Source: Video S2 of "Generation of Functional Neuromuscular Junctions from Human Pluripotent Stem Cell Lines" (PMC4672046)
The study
The authors grow human embryonic or induced pluripotent stem cells as floating spheres in neural induction medium for over 6 weeks. They then dissociate spheres of all types and sizes, without selection, and plate the cells as a monolayer on polyornithine and laminin, without bFGF, to learn what the non-neural cells become.

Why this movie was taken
To follow one fixed area through the terminal differentiation phase. The related figure gives the embryonic line HS306. Single-panel phase contrast, 10X objective, with no fluorescent marker or stain. The stated interval is 30 min for 6 days; the printed clock runs from 7.9.2012 0:52 PM to 13.9.2012 6:13 PM, about 149 h. Medium was changed every other day. Scale bar 200 pixels; its length in micrometres is not given.

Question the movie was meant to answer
How do the shape, movement and arrangement of the plated cells, and their contacts with one another, change over time, if at all?

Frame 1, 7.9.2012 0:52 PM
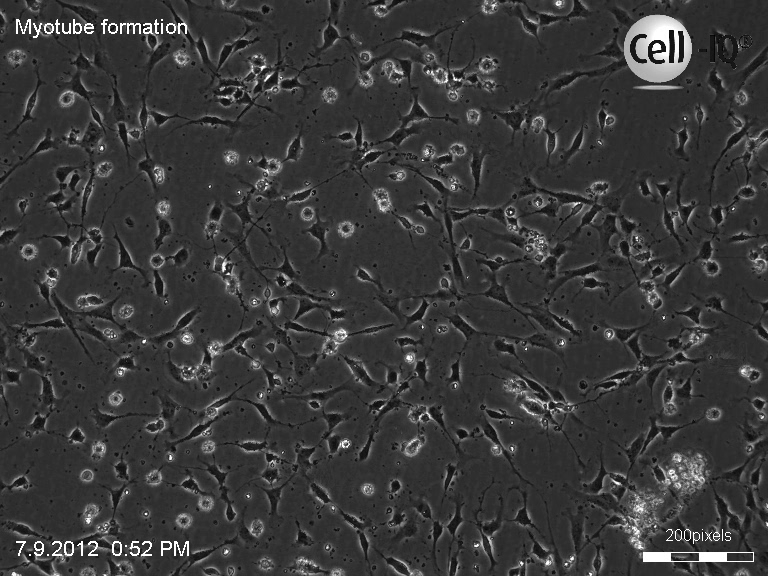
These are progeny of human pluripotent stem cells, a mixed population dissociated from neural-induction spheres and now attached to polyornithine and laminin. Cells grip laminin through integrins, spread, and extend processes. Without added bFGF, a signal that generally favours progenitor proliferation, they are being pushed toward terminal differentiation. Neural progenitors would be expected to grow neurites and glial processes. The movie's printed title points to another fate, skeletal muscle: in known myogenesis, myoblasts leave the cell cycle, align, adhere and fuse into multinucleate myotubes. Six days of filming can test whether cells here elongate, align and merge, though unstained phase contrast cannot prove identity.

At present the culture is a sparse population of mostly separate cells. They have already attached and polarised into spindle, triangular and multipolar forms, with open substrate between them and no shared orientation across the field. Some extend long, thin processes that reach neighbours, so contacts exist but are mostly tip-to-tip or in small groups; these could be neurites or the extensions of migrating mesenchymal-like cells. Scattered rounded, refractile cells are probably poorly attached, dying or, in some cases, dividing, and the granular clumps are probably incompletely dissociated sphere remnants or dead cells. No myotube is recognisable yet.

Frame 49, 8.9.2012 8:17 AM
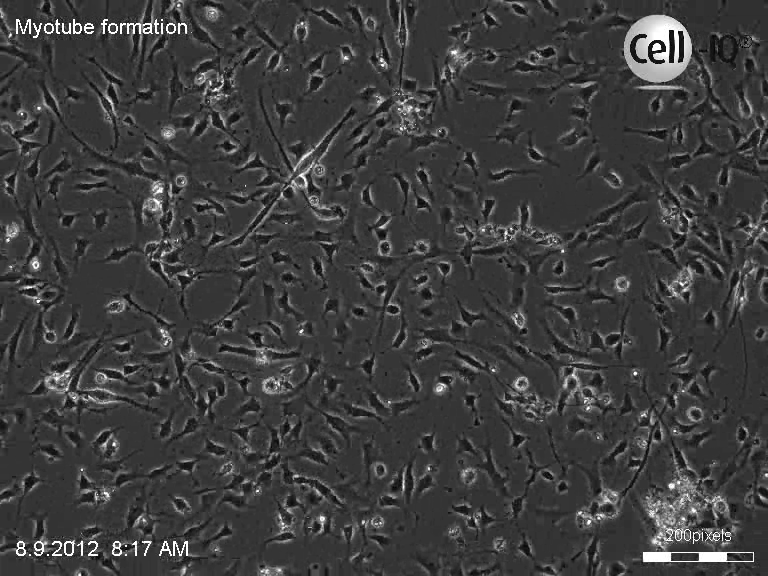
The population is filling in and remains motile, while a minority of cells takes on a much longer, straighter form. Rounded, refractile cells drop sharply in about the first 75 minutes, as flattened cells increase, so many probably attached late, though some may have been washed away, because the view also shifts then. Rounded cells then stay few, yet attached cells go on increasing, by roughly a third, until about 1 AM, and then level off. Later growth without a pool of floating cells points to proliferation or immigration; withdrawing bFGF has not emptied the dish.

Among these short spindle and stellate cells, long phase-bright cells or bundles appear by late evening. In the morning, several cross near the upper-left centre, each spanning many neighbouring cell lengths, with rounded cells at the crossing. Their positions and partners change within hours, so these contacts are probably still adhesive and reversible. They could be elongating myocytes or early myotubes, but tightly apposed spindle cells would look similar, and neither membrane fusion nor multiple nuclei can be resolved. Alignment is only local; the surrounding sheet still has no common axis.

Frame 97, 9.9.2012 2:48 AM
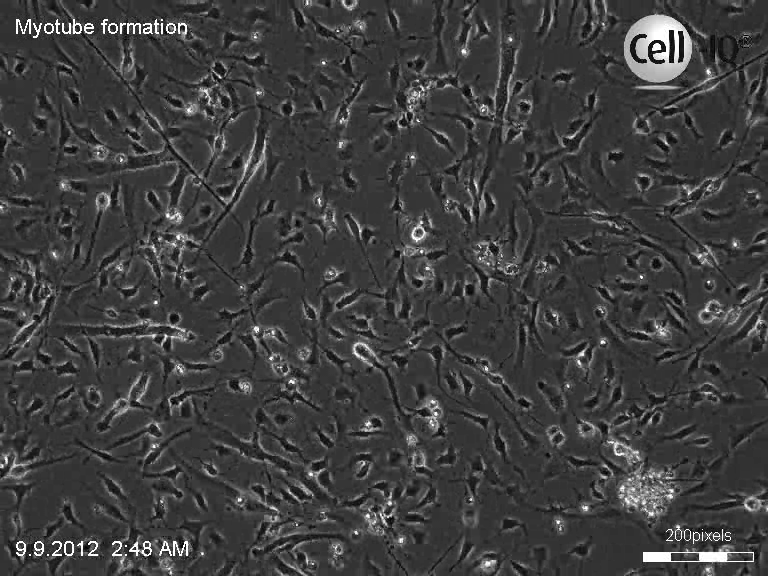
The long cells are becoming more widely distributed, but their assemblies still come apart within hours, and tension in them now shows. The crossed group near the upper-left centre resolves into one long diagonal strand with an upright process attached near its middle. Between 2:51 and 3:14 PM it parts there; the lower half recoils into a blunt, bright body and by 4:00 PM both pieces are compact. Separate cells joined by adhesion and pulled by actomyosin would do this, although a torn cell is possible.

The lower body then travels to a transverse cell at left, and by 7:06 PM they share a junction with three arms. Around 9:25 PM the lower arm lets go and retracts, while the other two arms stay in line as a long, straight strand. Beaded strands running toward the granular aggregate at lower right have largely dispersed by 2:48 AM.

The swellings could be nuclei within early myotubes or separate cells lined up end to end; phase contrast cannot decide. The aggregate has become rounder, through compaction or cell loss. Most surrounding cells remain short and unaligned, so elongation still involves only a subset.

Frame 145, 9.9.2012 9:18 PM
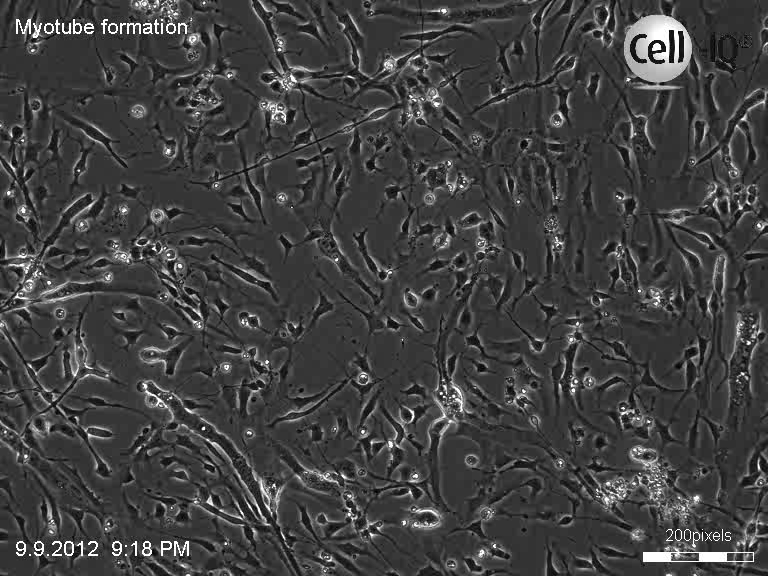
Long cells now pull hard enough to break loose, and the released bodies gather into a new node. In the lower-left region a diagonal strand present by late morning lengthens, and parallel neighbours line up beside it by evening. It is still stretched out at 8:55 PM; by 9:18 PM its upper end has let go and drawn back, leaving a blunt, bulbous tip. The bulb therefore reports shortening, probably by actomyosin after an adhesion failed. Whether the strand was one fused cell or a bundle cannot be told.

Near the centre, a granular swelling hangs at the end of a process by mid-afternoon. Around 5 PM a thick body in the neighbouring parallel bundle loses its hold and recoils into a granular ball by 5:27 PM. The two meet where thin processes cross, share one bright outline by 8:09 PM, and by 9:18 PM form one granular swelling drawn between two long arms. Fusion would look like this, but so would two contracted cell bodies tightly packed under tension. A broad, granule-studded cell at the right edge may be a myotube accumulating vacuoles or starting to degenerate.

The sphere-like aggregate reverses its earlier rounding, loosening from midday and breaking into patches. Many short cells remain unaligned, so elongation is still partial.

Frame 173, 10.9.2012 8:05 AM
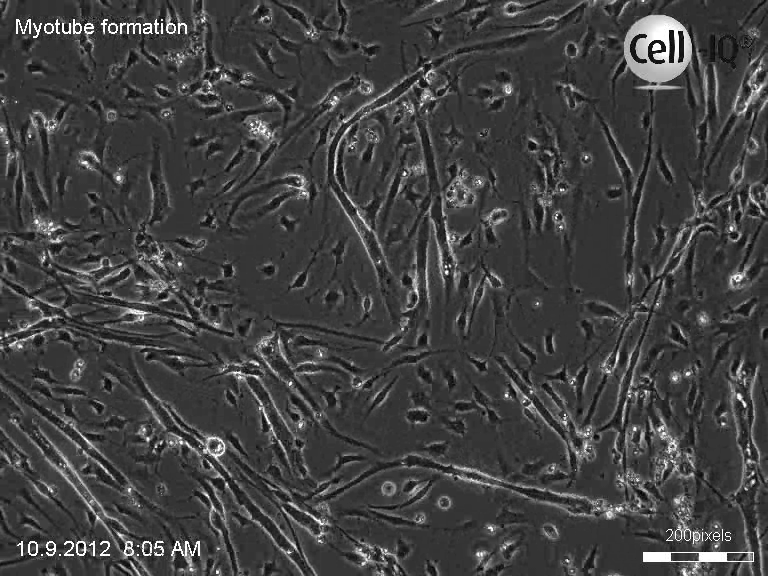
Long cells now persist for hours and come to dominate much of the lower-left half, where they lie in roughly parallel diagonal bundles. That is local alignment, the arrangement that brings myoblast membranes together in known myogenesis. The freed lower-left strand goes the other way, shrinking to a granular mass by 10:05 PM.

The central node shows tension at work. Its lower arm lets go between 9:18 and 9:41 PM and recoils, while the granular swelling flattens into a thick arm reaching the aggregate by 10:05 PM; a third arm makes a three-way junction by 11:37 PM. Around 2 AM the upper arm releases, and its bright, rounded tip draws slowly upward, probably by actomyosin pull against residual adhesions. The other two arms remain as one smooth arch through 8:05 AM.

A separate long cell meets that rounded tip by 6:10 AM, and by 6:56 AM the two look like one strand. By 8:05 AM they lie side by side, with the granules still in the original end, so this end-to-end contact was sliding adhesion, not fusion.

A bent strand, clear by 2:42 AM, reaches from the centre toward the top by 8:05 AM with fairly even width, the most myotube-like form yet. Short cells appear sparser, perhaps through recruitment, migration or loss.

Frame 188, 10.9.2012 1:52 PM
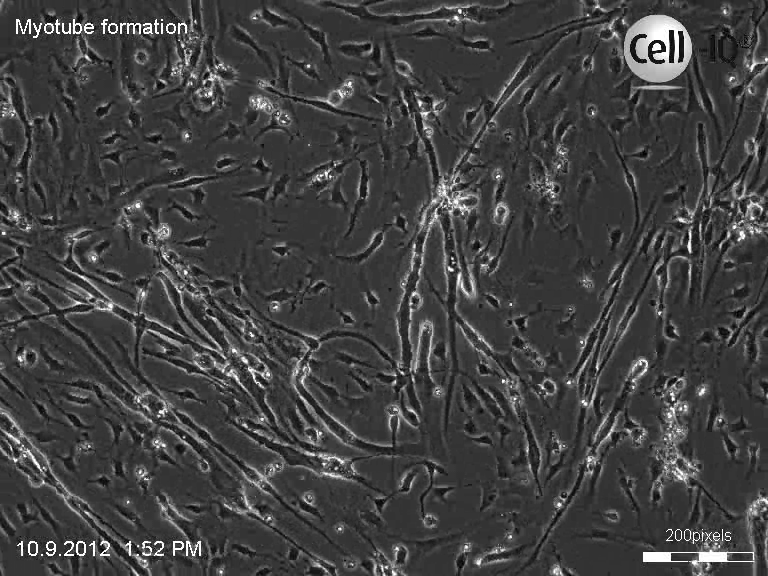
Contractile pull is now rearranging whole strands, and the long cells behave as linked mechanical units. The even-width bent strand I called most myotube-like gathers small granular cells at its bend by 8:51 AM, then straightens and swings sideways until, by 0:42 PM, it meets its upright neighbour at a granular node with several arms. That bend was probably an adhesive junction between separate units, so I over-read the strand as one continuous tube.

The smooth arch also fails: between 8:51 and 9:14 AM it parts near the aggregate, leaving a short remnant there. Its blunt end draws back steadily, then between 10:24 and 10:47 AM the other end also gives way and the body collapses into a compact, bright hook that has rounded up by 11:33 AM. Shortening this fast points to stored actomyosin tension. The break left a clean-ended remnant, which suits a joint between two cells, though a torn tube is possible.

The lower-left bundles, by contrast, keep their diagonal alignment as individual strands shift, and strands in the right half line up nearly upright, so two aligned domains now face each other. Side-by-side contacts probably share load. Many short cells still remain outside them, and fusion itself is unresolved.

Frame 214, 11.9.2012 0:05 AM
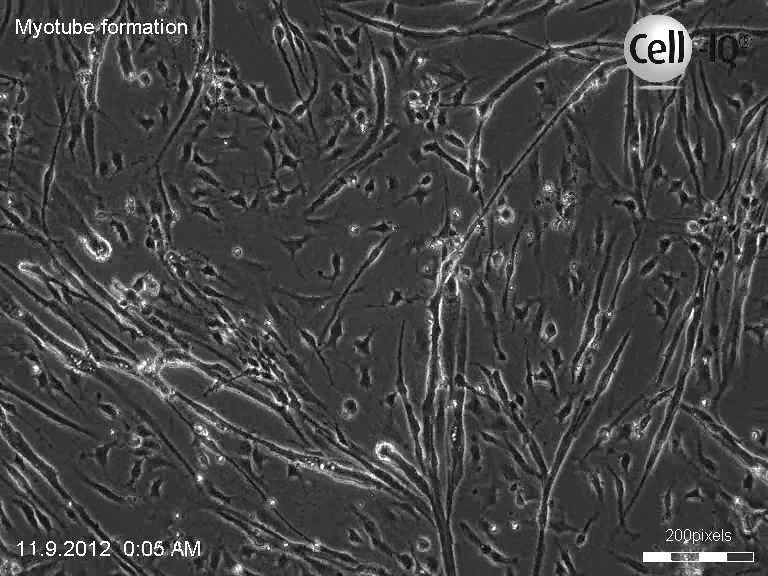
The long cells are joining into a larger tension-bearing network. By 7:05 PM the lower-left bundles and upright central strands meet near the bottom centre, and their tapered ends stay gathered there through 0:05 AM. This shared attachment, which outlasts most earlier contacts, probably lets opposing pulls straighten and align whole strands. The granular central node also persists, though its arms rearrange; by 0:05 AM a taut strand runs from it toward the upper right, beside newly prominent branched cords.

Within the lower-left bundle, thick, granular bodies with blunt, bright ends form and shift among their neighbours from mid-afternoon, probably as tips release and retract. Between 10:33 PM and 0:05 AM, a branched junction bridges adjacent strands and open gaps separate them. Merging membranes could produce this, but so could adhesion and pulling; without visible nuclei, fusion remains unproven.

The lower-right aggregate disappears between 5:20 and 5:49 PM, just as the whole view jumps. It was therefore probably swept off when the dish was handled, perhaps for a medium change, having been held less firmly than the strands, which stay put. Short, unaligned cells persist between cords.

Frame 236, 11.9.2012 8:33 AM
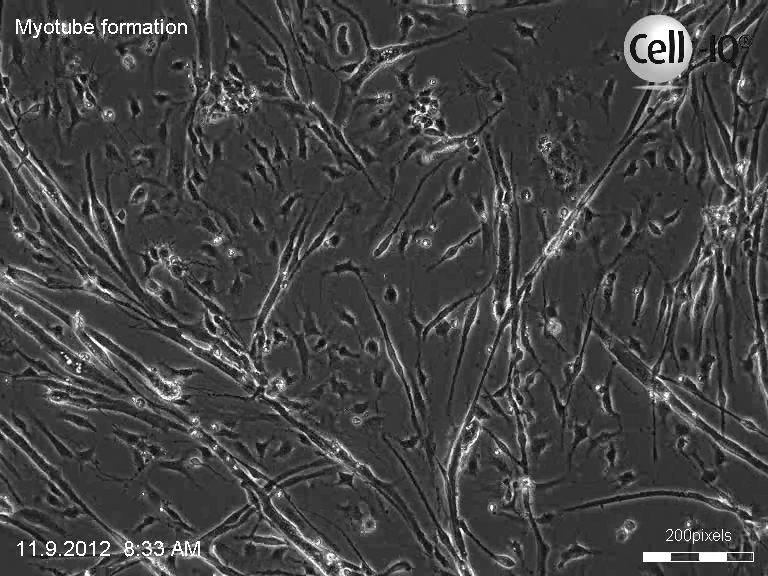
The network is remodelling by selective release: some strands let go and recoil while others are pulled into longer, straighter cables. In the lower left, the branched bridge has come apart by 0:51 AM, which favours reversible adhesion there over fusion. Between 2:00 and 2:24 AM a thick, granular body frees its end from the bottom-centre gathering; its blunt, bright tip draws back along its neighbour, quickly until about 4:45 AM and then much more slowly. Other diagonal strands still reach the gathering at 8:33 AM, so load has probably shifted onto them.

The granular central node proved temporary. By 4:19 AM its upper-right strand and lower cord form one nearly straight line, while a thick, granular, blunt-ended body then separates alongside and lies across it. The upper-right branched cords have also come apart.

Long cells still grow or migrate as well: at right, a broad, tapered body advances up and across the upright strands, probably by protrusion at its tip. It looks myotube-like, but its nuclei cannot be counted. Short cells remain unaligned.

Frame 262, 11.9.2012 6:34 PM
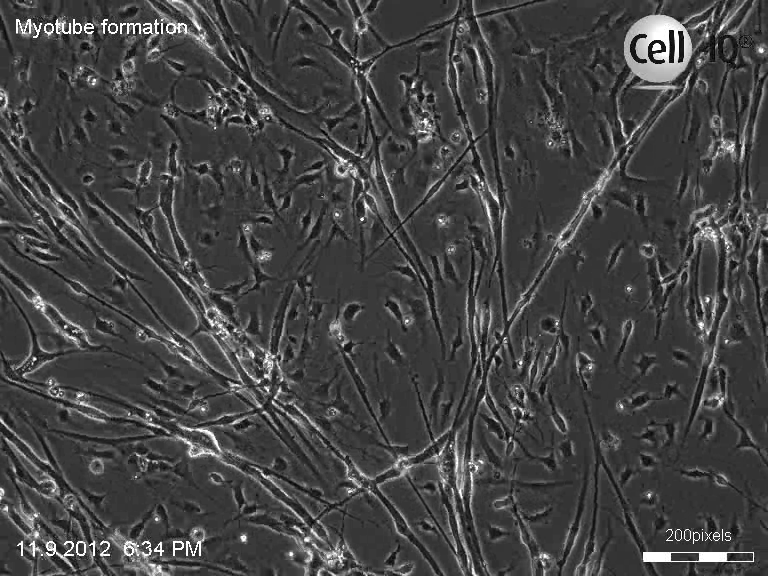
The strands are cycling between release, recoil and re-attachment, and cross-links between bundles now last for hours. In the lower left, the blunt-ended body keeps drawing back up its bundle all day, slowly enough to suggest adhesions slipping under actomyosin pull. A neighbouring strand ends in a swollen bulb by 3:06 PM; this retreats and by 6:34 PM has sharpened into an angular, tethered form, probably because it has gripped its neighbours again.

From midday a granular, branched body bridges two lower-left strands, and a transverse cord ties that bundle to the bottom-centre strands; both remain at 6:34 PM. The straight upper-right cable also endures, while a new diagonal strand forms from the top into the centre. Such persistence would suit fusion, but firm adhesion explains it equally well.

The broad body at right that I read as growing lets go between 10:06 AM and 0:01 PM and recoils, so its advance was reversible.

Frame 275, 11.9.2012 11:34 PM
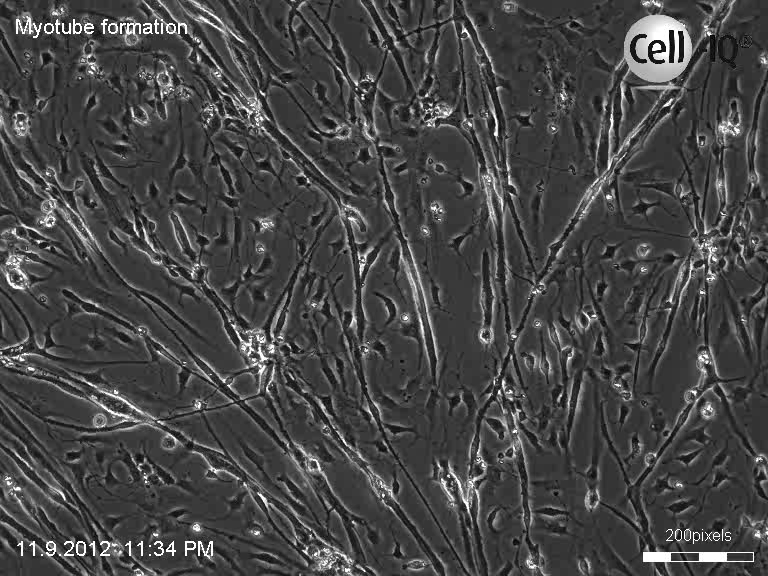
The network is shedding its cross-links while the cells gather into new radial hubs and longer strands. The transverse cord proved temporary: between 6:34 and 7:20 PM its lower-left end let go, and it curled back and compacted against the bottom-centre strands by 8:06 PM. By 8:52 PM an upright body has also come free of that gathering, and its blunt, bright tip retreats upward, at about half its initial pace after 10 PM, as expected when stored actomyosin tension runs down against residual adhesions.

Granular cells along the lower-left bundle pack into a bright node with radiating strands, probably pulled together by opposing tension. At right, another node fans out arms and a three-way junction forms below it.

In the centre, a spindle cell meets a strand descending from above by 9:15 PM; by 11:34 PM they form one apparently continuous line. End-to-end fusion would look like this, but so would adhesion. The lower-left swelling kept sliding up its strand, so the re-gripping I inferred did not hold it in place. Cross-links come and go, yet more of the culture now shares one diagonal axis.

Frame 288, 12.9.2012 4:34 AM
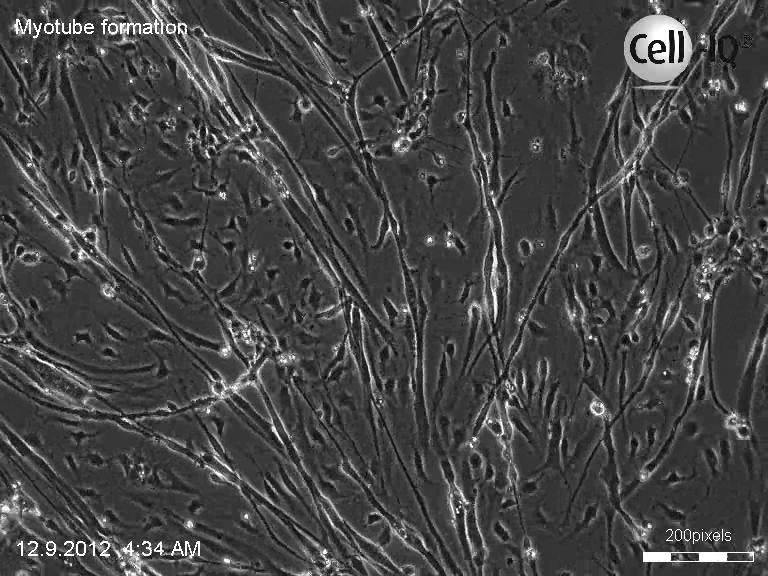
The network is rebuilding links under tension, so the shedding I described at 11:34 PM was one phase of turnover. Alignment keeps spreading: the upper-left cells have joined the diagonal, and nearly three-quarters of the field now lies near one common axis, against about a third expected by chance. In the lower left, a thin process to the granular node thickens after about 3 AM into a curved cord with a bright junction, while the node's cells loosen and spread along it. They probably feed the cord as the pull redistributes. Above, a broad long cell extends and by about 1:52 AM meets the beaded strand end-on; that contact holds.

In the centre, the blunt-ended strand stops short of its anchorage and, between 3:02 and 3:48 AM, becomes indistinguishable from its neighbour, with a bright swelling at the join. Lateral fusion would look like this, but so would tight adhesion around a recoiled cell body.

At right, the node's fan has reduced to a few arms around a cell-poor gap, and the three-way junction below has come apart. Short cells still lie unaligned between cords.

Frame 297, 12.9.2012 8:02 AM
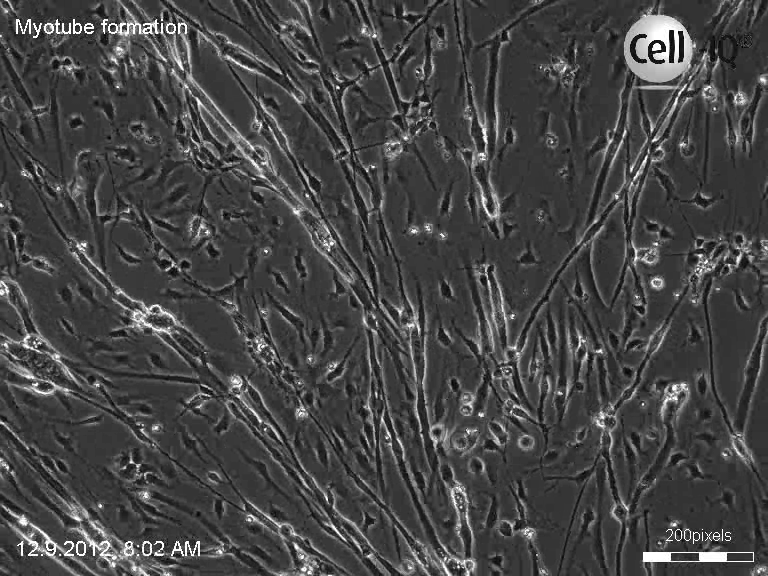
Tension is outrunning adhesion in several places at once, so long cells let go and shorten while others make new contacts. In the lower left, the curved cord loses its bright junction and, between 5:43 and 6:29 AM, snaps back to a blunt, hooked body. This then retreats more slowly to the granular swelling by 8:02 AM: probably rapid elastic recoil, then actomyosin shortening against residual adhesions. Above it, a bright end slides down the beaded strand from about 5:43 AM and packs into a lobed swelling, so the bundle carries on with material gathered along it. Meanwhile a long cell below extends its tip until it reaches that bundle by 8:02 AM, partly replacing the lost cross-link.

In the centre, the upright strand separates at or near its swollen join between 7:15 and 8:02 AM, which makes the possible lateral fusion I noted at 4:34 AM less likely than adhesion. At right, a strand beside the cell-poor gap has also recoiled to a blunt tip. The main diagonal bundles and the upper-right cable persist.

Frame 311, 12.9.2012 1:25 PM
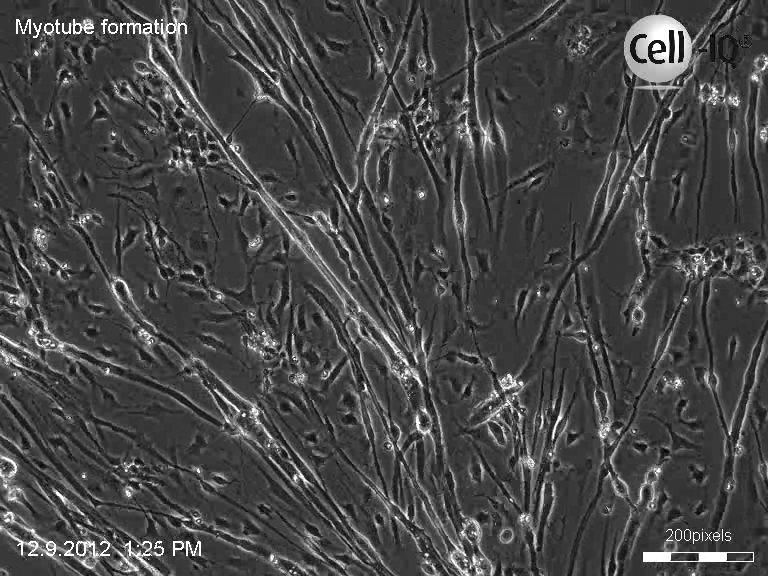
Long cells are now slipping along their neighbours within intact bundles, so material gathers where strands converge while the bundles themselves hold. In the central diagonal bundle, a granular swelling travels steadily downward from about 8:48 AM, then nearly stops at the convergence by 0:38 PM. A long, straight, parallel-edged body lengthens behind it, which favours an advancing end guided by adhesion to neighbours over simple recoil. It is strongly myotube-like, but its nuclei cannot be counted.

The lobed swelling at lower left likewise slides down to the junction with the long cell, whose contact has held. Behind it, a rounded tip follows from mid-morning, probably retracting after release.

The separated upright strand first draws its blunt end upward, quickly and then slowly. A long cell below shifts upward, and by 0:38 PM it reaches the granular cells there, re-spanning the gap. Below, refractile cells pack into a cluster, probably through retraction or death. This repair again suits reversible adhesion; fusion remains unproven.

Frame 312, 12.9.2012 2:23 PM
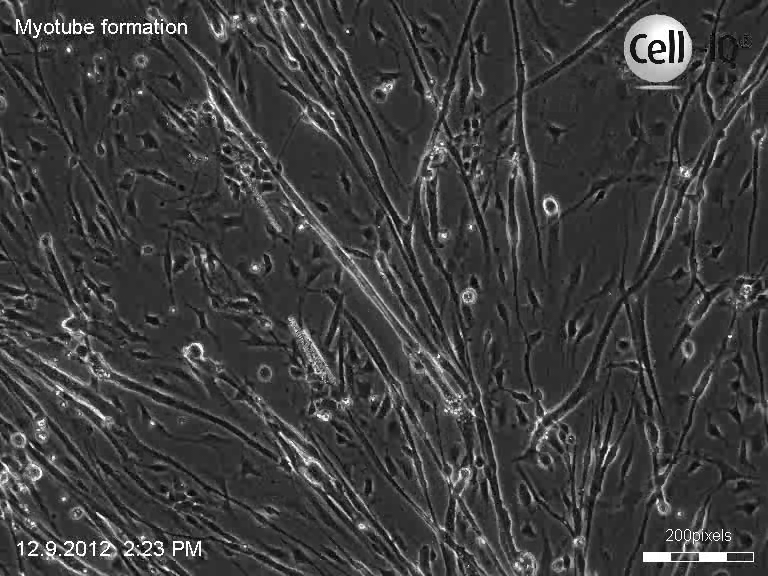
The long-cell network keeps its architecture while loosely held cells move or are lost, so its anchorage must be strong enough to withstand disturbance. The whole view jumps together between 1:25 and 2:23 PM, probably because the dish was handled or repositioned, perhaps for a medium change, so only movements relative to neighbours count as biology.

By that measure, the straight, parallel-edged central body and the granular swelling at its convergence have held, as have the V-shaped junction above and the upper-right cable. In the lower left, the rounded tip draws further down its bundle, opening a gap behind it, consistent with continued actomyosin shortening after release; the junction below it persists.

Several refractile clusters shrink or disappear. The one packed below the upright strand thins, exposing the end of a thick diagonal cell, which favours weakly attached or dying cells there. Isolated round cells also appear, either detached or dividing. Fusion is no clearer.

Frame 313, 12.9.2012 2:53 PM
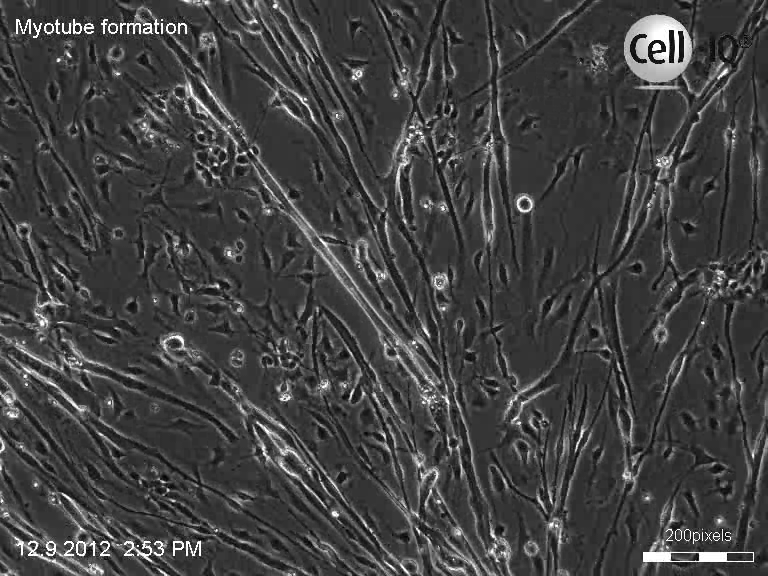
The network keeps its load-bearing cables while individual ends let go. The view has shifted again, so only movement relative to neighbours counts. By that measure the straight, parallel-edged central body, its granular swelling and the upper-right cable have held, which points to firm anchorage.

In the lower left, the long cell now appears to stop short of the bundle in a tapered tip, so the junction I called persistent has probably released under actomyosin pull. The rounded tip above creeps only slightly down its bundle. At the V-shaped junction, the arm from the granular node no longer clearly reaches the apex, and a short, blunt body lies just below, possibly its recoiled end.

Beside the central body, small cells sit in compact clusters, spared by the disturbance. A bright cell nearby has become spherical and shifted, so it is loosely attached, dying or dividing. The hatched rod seen at 2:23 PM is gone and was probably an image artefact, not sarcomere striation.

